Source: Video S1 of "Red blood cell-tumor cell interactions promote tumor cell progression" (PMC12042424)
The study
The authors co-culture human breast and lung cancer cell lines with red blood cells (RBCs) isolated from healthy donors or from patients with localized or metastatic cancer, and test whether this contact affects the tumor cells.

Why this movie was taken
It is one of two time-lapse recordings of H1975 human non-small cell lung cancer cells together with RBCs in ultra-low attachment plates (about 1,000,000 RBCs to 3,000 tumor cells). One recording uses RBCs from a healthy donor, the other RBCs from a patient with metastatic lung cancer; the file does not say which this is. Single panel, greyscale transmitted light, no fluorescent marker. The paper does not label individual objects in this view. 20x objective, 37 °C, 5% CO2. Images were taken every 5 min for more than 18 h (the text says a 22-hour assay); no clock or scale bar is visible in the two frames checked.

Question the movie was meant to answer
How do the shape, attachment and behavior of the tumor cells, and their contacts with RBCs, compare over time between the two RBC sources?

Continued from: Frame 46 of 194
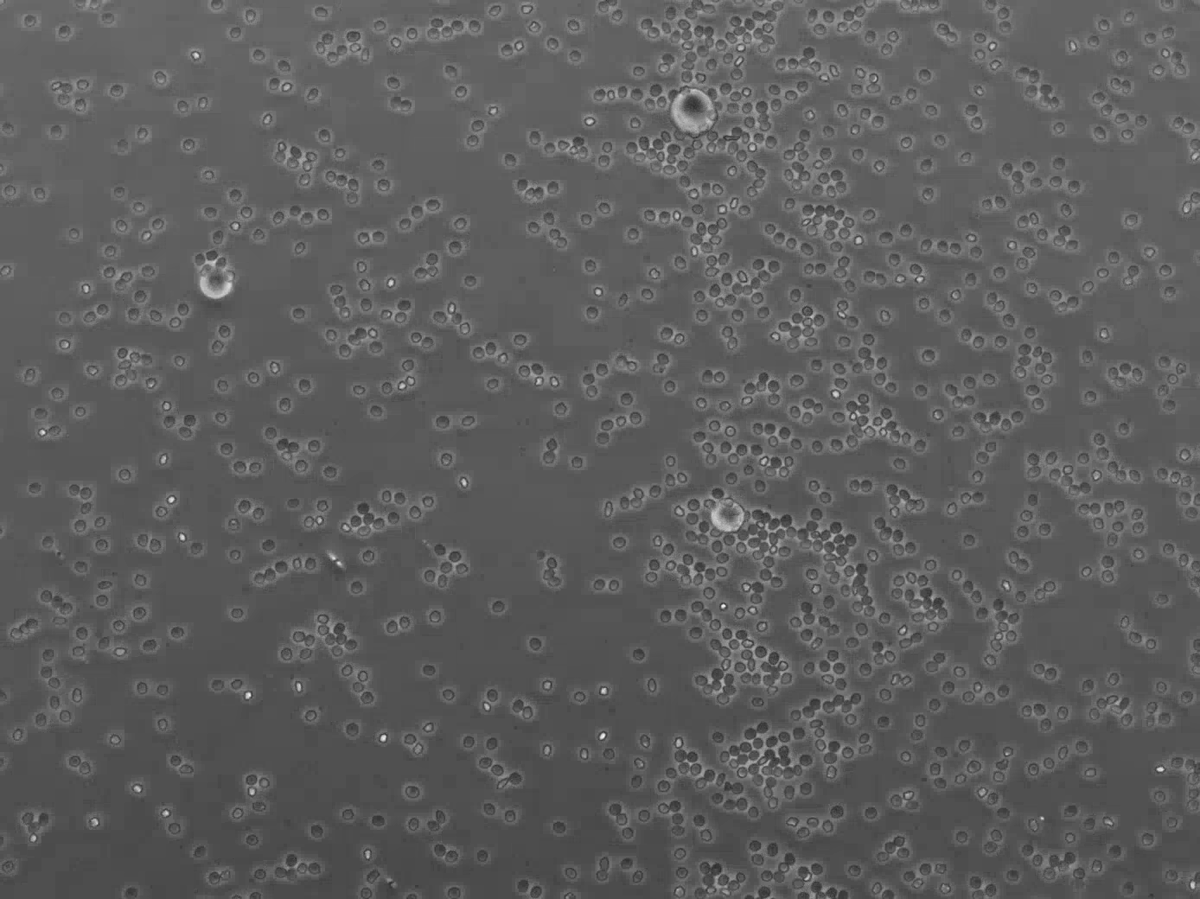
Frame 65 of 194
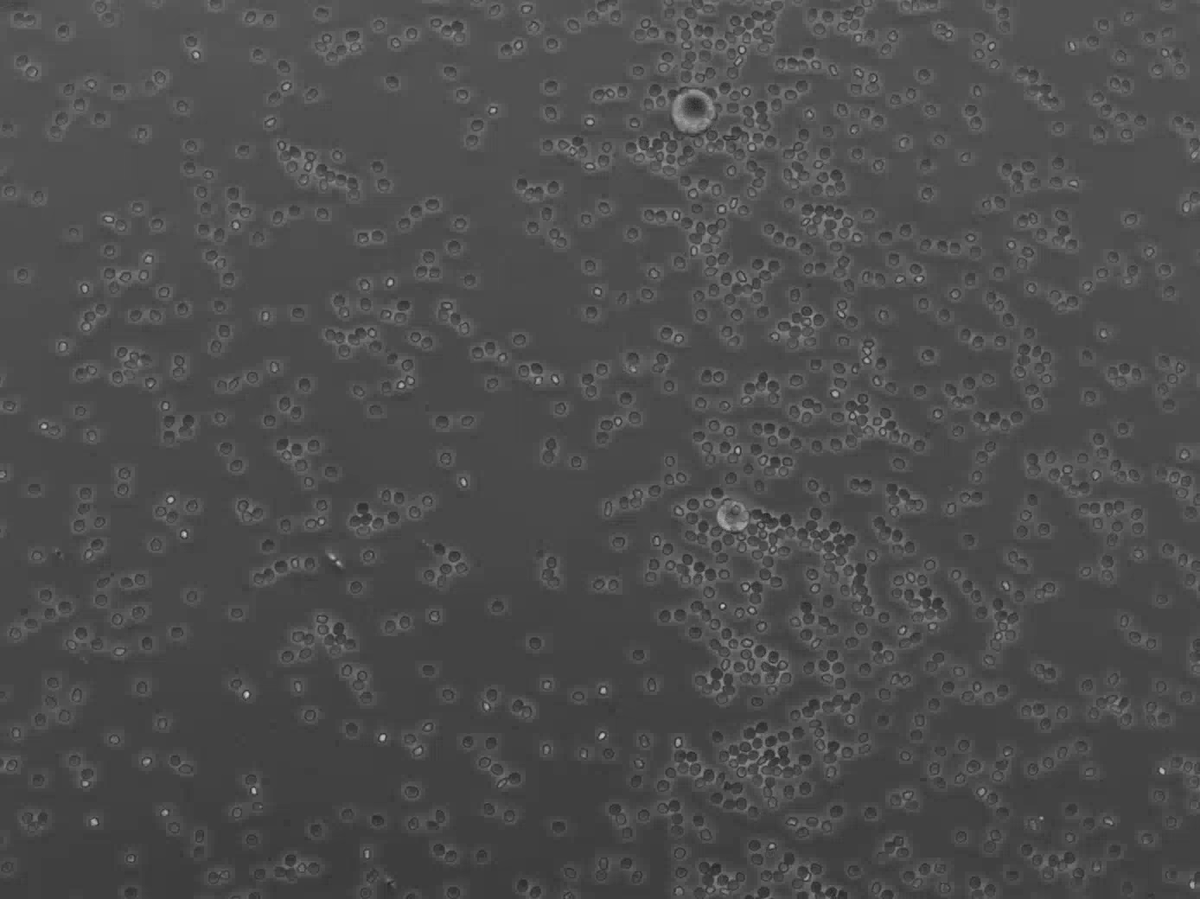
The tumor cells continue to behave as separate, weakly anchored bodies while most RBCs around them become fixed. Over about 95 minutes one tumor cell is carried off and two stay parked. The traveling sphere barely moves for the first quarter hour, then covers roughly seven RBC diameters in the next 15 minutes and about 13 in the 15 after that, before leaving along the common drift path. It stays round throughout, so this looks like release from a brief obstruction or weak hold rather than crawling. RBCs still sit on its leading side well into the move, so some may travel with it, but individual cells cannot be followed closely enough to prove binding.

Most RBCs in the dense band, and many isolated ones, keep their places even as the sphere passes through the field. The current can evidently still move a loosely held tumor cell, so floor adhesion, more than still fluid or crowding, probably holds the RBCs. Those on the sparse side near the sphere's path still regroup in part.

The rough-edged cell shifts only about half an RBC diameter and looks less refractile; slight flattening or loss of integrity is possible, but illumination and focus also changed. The large cell stays round. Most RBCs remain intact.

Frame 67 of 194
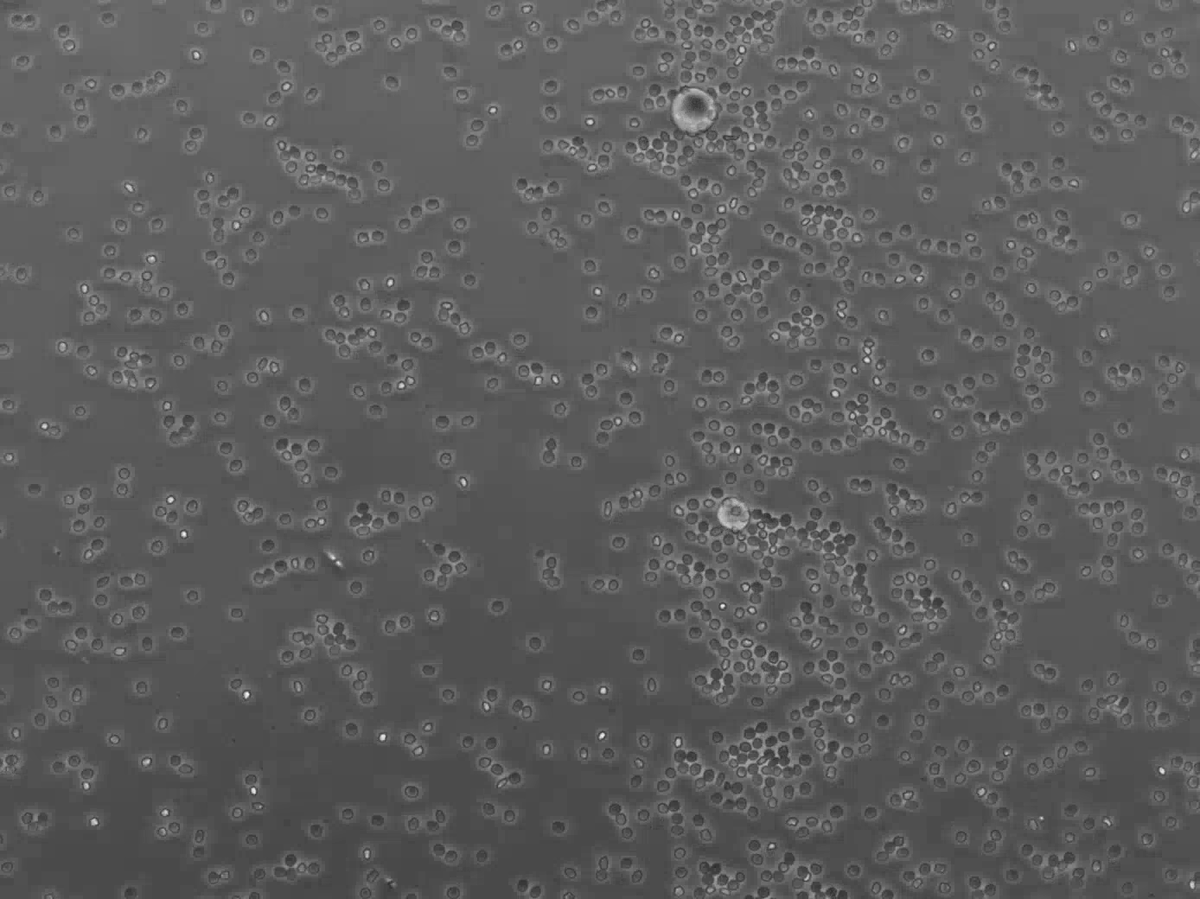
The tumor cells remain parked and separate. Over about ten minutes the large cell and the once rough-edged cell shift by no more than a fraction of an RBC diameter, and neither spreads, blebs visibly or gains a partner. The latter brightens again together with the whole background, so its dimming in my last note was probably illumination rather than flattening or loss of integrity.

The stillness says something about the RBCs too. Much of the dense band keeps its arrangement, but so do many isolated discs in the sparse area beside it. A freely settled RBC should wander roughly a cell diameter in this time by thermal motion alone, so these are probably weakly held by the floor, and crowding is not needed to explain it. RBCs toward the sparse far side still regroup, some into a short row, so holding is uneven. RBCs next to the two tumor cells largely stay put, but since distant RBCs do as well, this is not evidence of specific binding.

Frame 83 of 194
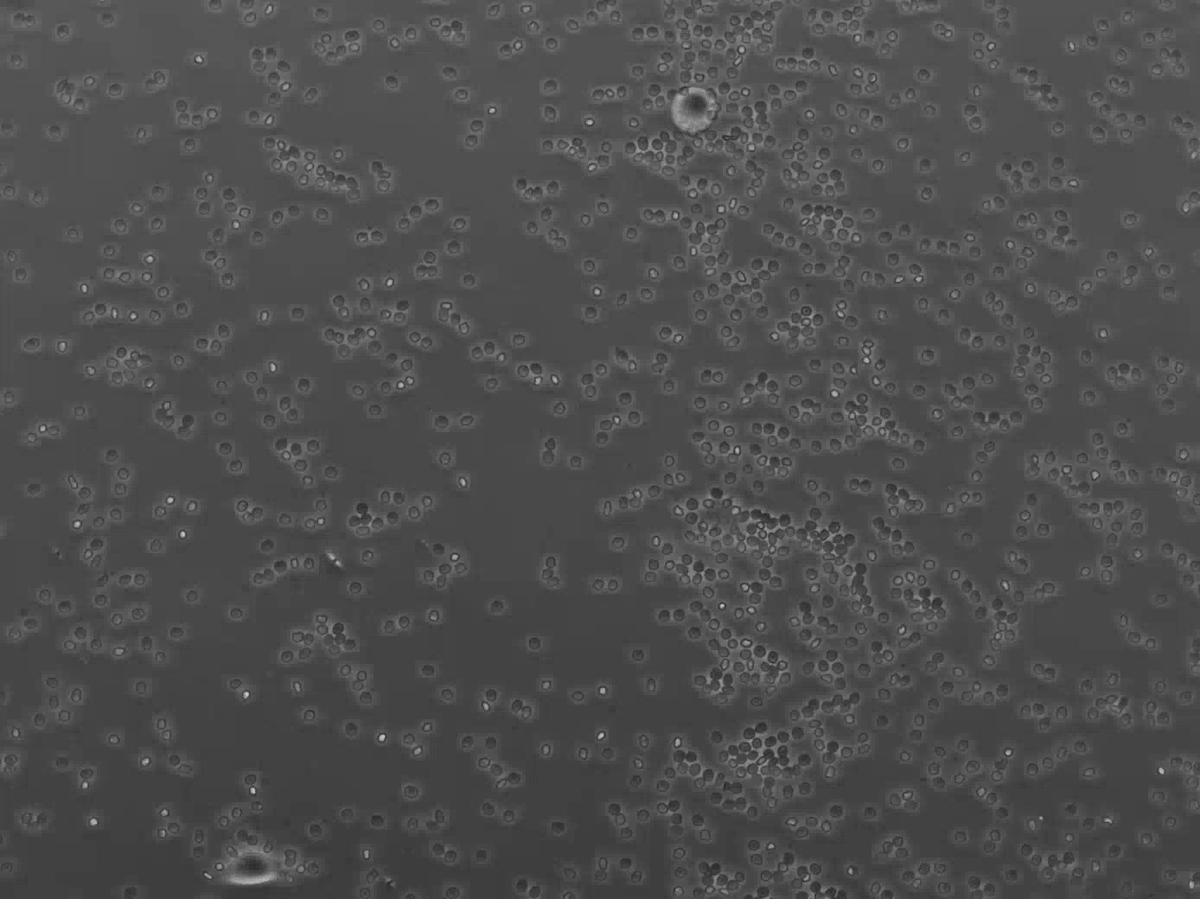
The once rough-edged tumor cell gives up its rounded form, either by rupturing or by flattening out among the RBCs. It is still a compact, refractile sphere for the first few minutes. Its margin then turns ragged, the body shifts back and forth by about an RBC diameter, and by about half an hour it covers a broad, thin area with RBCs visible through it and a sharply curved outer edge. The brightness then drains away, leaving a dark, hazy patch that fades over the next 20 minutes to a faint RBC-poor trace.

Membrane failure after blebbing would release the dense cytoplasm and do this. Yet the curved, moving edge also suits large blebs or a spreading lamella, and a flattened cell would likewise lose its halo; no clear nucleus decides between them. It shows neither anoikis nor RBC-driven killing. Neighboring RBCs shift or tilt but do not lyse, and the large tumor cell stays round and parked.

Another large body, probably a tumor cell or small clump, enters elongated and bordered by RBCs. It advances roughly one to one and a half RBC diameters in 25 minutes, slow enough for crawling, although drift remains possible.

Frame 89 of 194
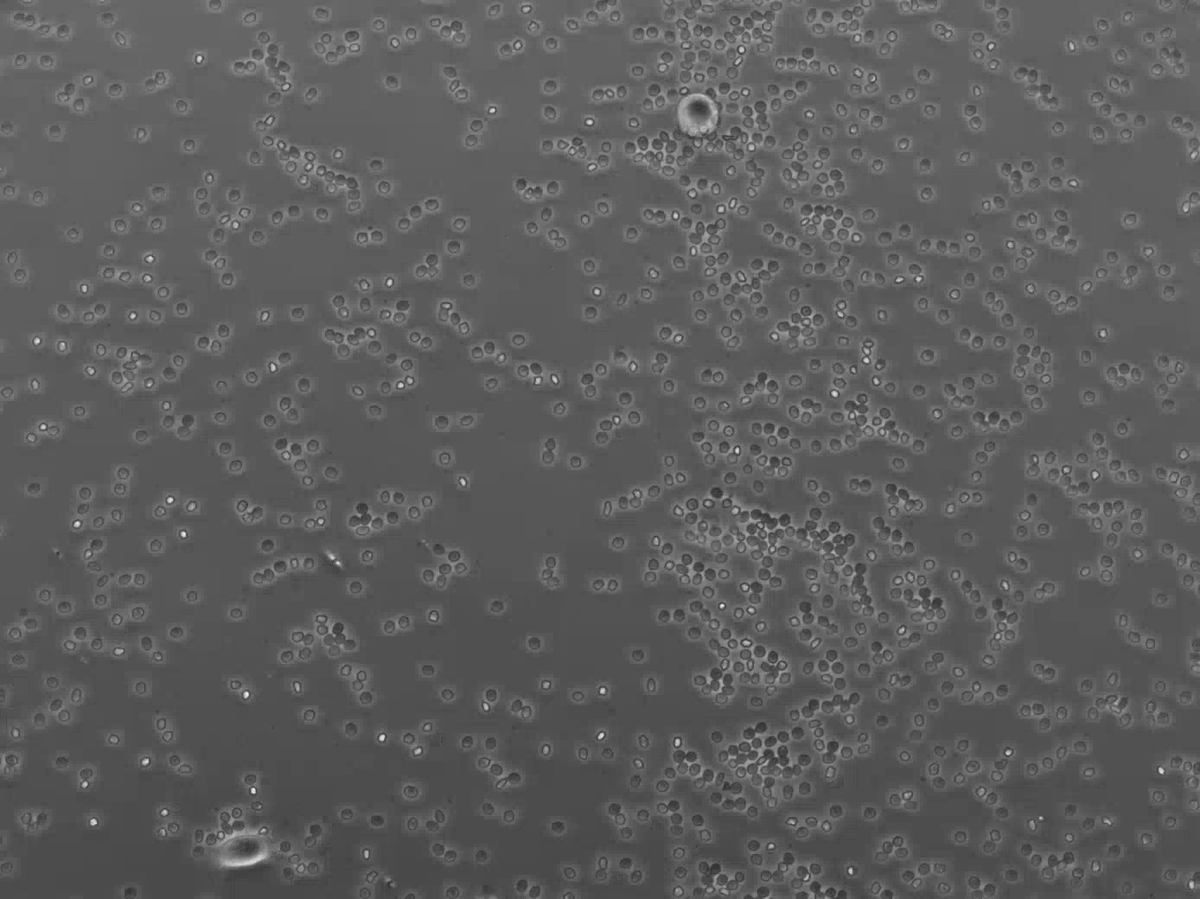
The large incoming tumor body is probably crawling. Over 30 minutes it advances steadily by about one and a half RBC diameters, whereas RBCs across the dense band have almost stopped and those elsewhere on its own side show no net drift. A thick, bright rear, tapered corners and a thin, clear margin outlined by an arc on the leading side give it the look of a spread, polarized cell, although that margin could also be a broad bleb. At roughly 0.4 µm/min, or less if images are further apart, it is within the range expected of carcinoma cells.

The RBCs it meets are displaced: more than half of those around it change place, against about one in twenty in the dense band, and the floor behind it is left clear. An edge-on RBC beside it also moves forward several diameters, so a weak local current may add to the push. This is contact by shoving rather than evidence of binding.

The large parked cell shifts by about half an RBC diameter and contracts slightly. Its margin looks more scalloped, perhaps from small blebs, but rotation or focus could do this. Neither tumor body ruptures, and most RBCs remain intact.

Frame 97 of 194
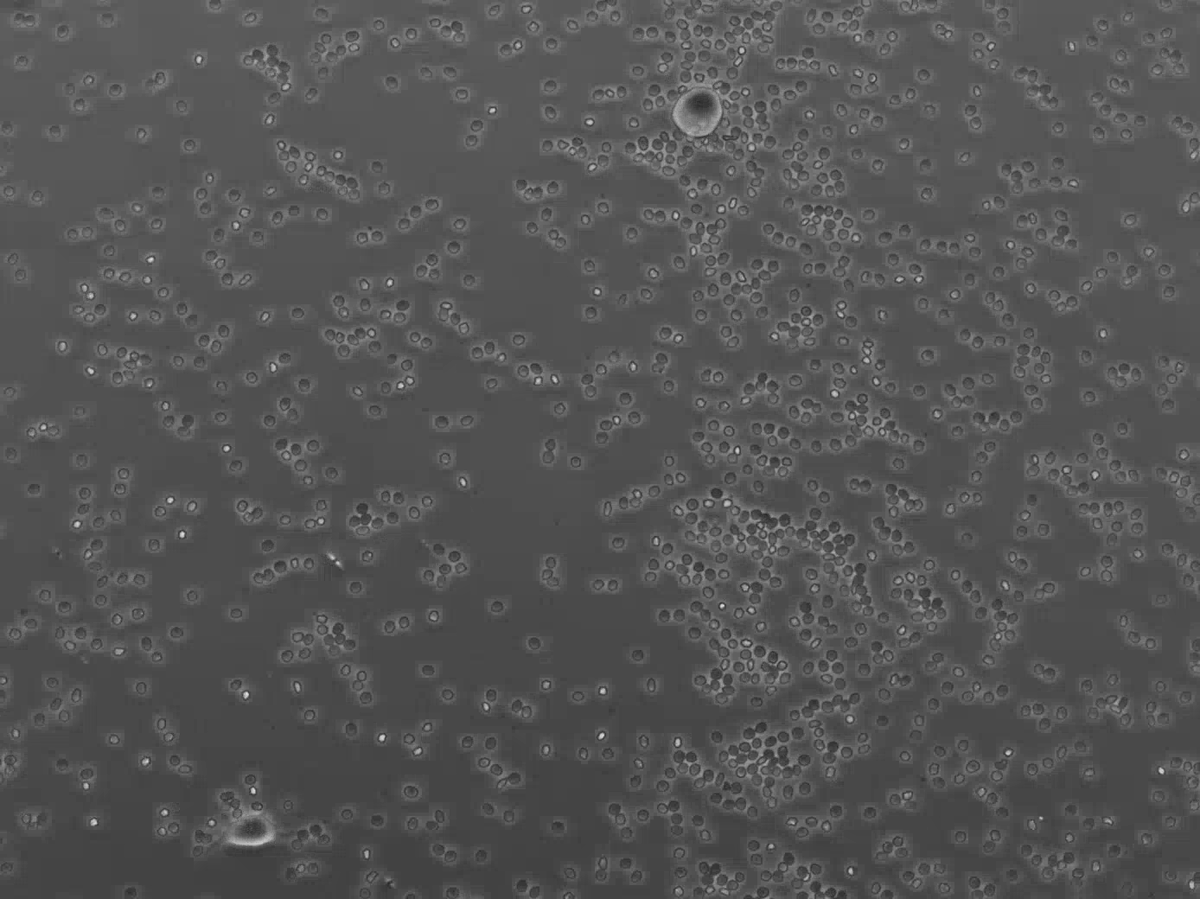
The large parked tumor cell is enlarging, by swelling or by starting to flatten. Over 40 minutes it widens by roughly 15% while staying centered in place, after having been slightly narrower than usual. Its scalloped margin smooths, its dark center broadens and its bright rim thins. If it is still near spherical, its volume has risen by about half, too much for ordinary growth. Failing ion pumps or a leaky membrane would draw in water, and small blebs could merge into one larger bleb. Flattening would widen it without any volume change, and one side view cannot separate these. It has not ruptured, and adjacent RBCs stay sharp.

The incoming tumor body advances another one and a half RBC diameters, closing on two RBCs ahead that barely move. Those RBCs are probably floor-bound, yet most others around it change place while over nine in ten RBCs in the dense band hold still. Continued slow advance past fixed RBCs supports crawling, with the thin leading margin still visible. Some sparse-side RBCs still shift a diameter or two, so a weak local disturbance is not excluded.

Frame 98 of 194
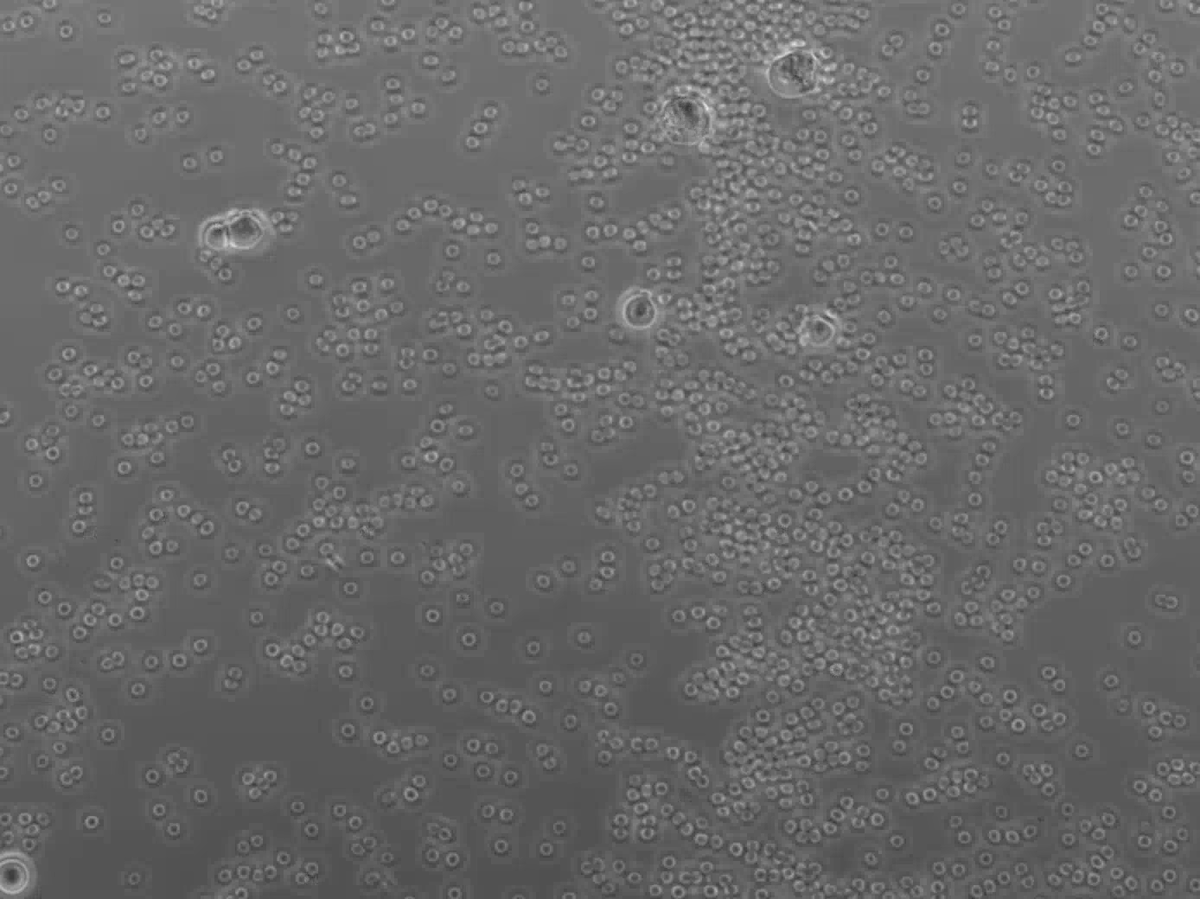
The tumor cells did not reassemble; the sequence has almost certainly restarted. Several spheres, an attached pair and two large granular cells beside a fuller RBC band cannot all reappear in one interval, and they match the opening population in my first note. This is therefore not renewed attachment, recovery or proliferation, and anything that follows is probably a replay rather than later biology. If 97 frames cover the whole recording, intervals must exceed five minutes and my earlier speeds are too high.

The cut does set start against end. The seven opening bodies include five that drifted out of view; of those left at the end, one is the large parked cell and one a later arrival, while another latecomer ruptured or flattened. The count therefore does not measure killing. A large granular cell near the parked cell's final position is only slightly narrower than that cell at the end. If they are the same cell, its net enlargement is modest. RBCs appear here as uniform rings, but the same cells looked like dark discs in the opening frame, so this difference is optical and says nothing about RBC shape.

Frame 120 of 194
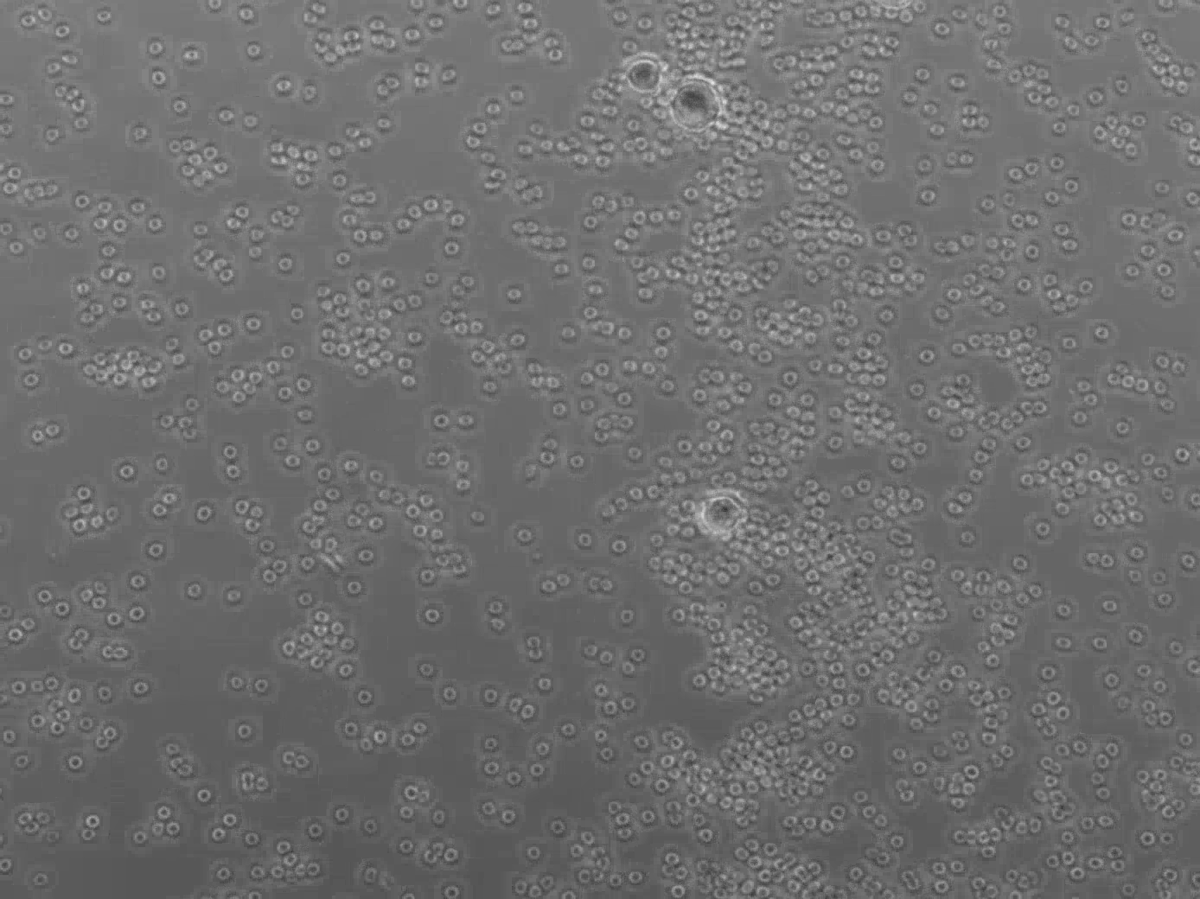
The tumor cells are repeating the opening drift, gathering and partial dispersal, and their arrangement now matches the stage described around frame 24, so this replay gives no independent evidence. It does help separate causes of arrest. The small sphere moves quickly, then nearly stops beside the large cell while the rough-edged cell is still being carried more than 20 RBC diameters. The current had therefore not failed everywhere, and the sphere was probably held locally. It shifts around the large cell's flank, from almost touching to a narrow gap, which fits a loose contact or blocked rolling better than a fixed cadherin junction.

One of the two large granular starting cells stays within little more than an RBC diameter and becomes the rounder, dark-centered parked cell. This strengthens the identity I proposed last time, and since it starts only slightly narrower than it ends, its net enlargement is small. RBCs regroup freely without visible lysis: only about half keep their place from one frame to the next.

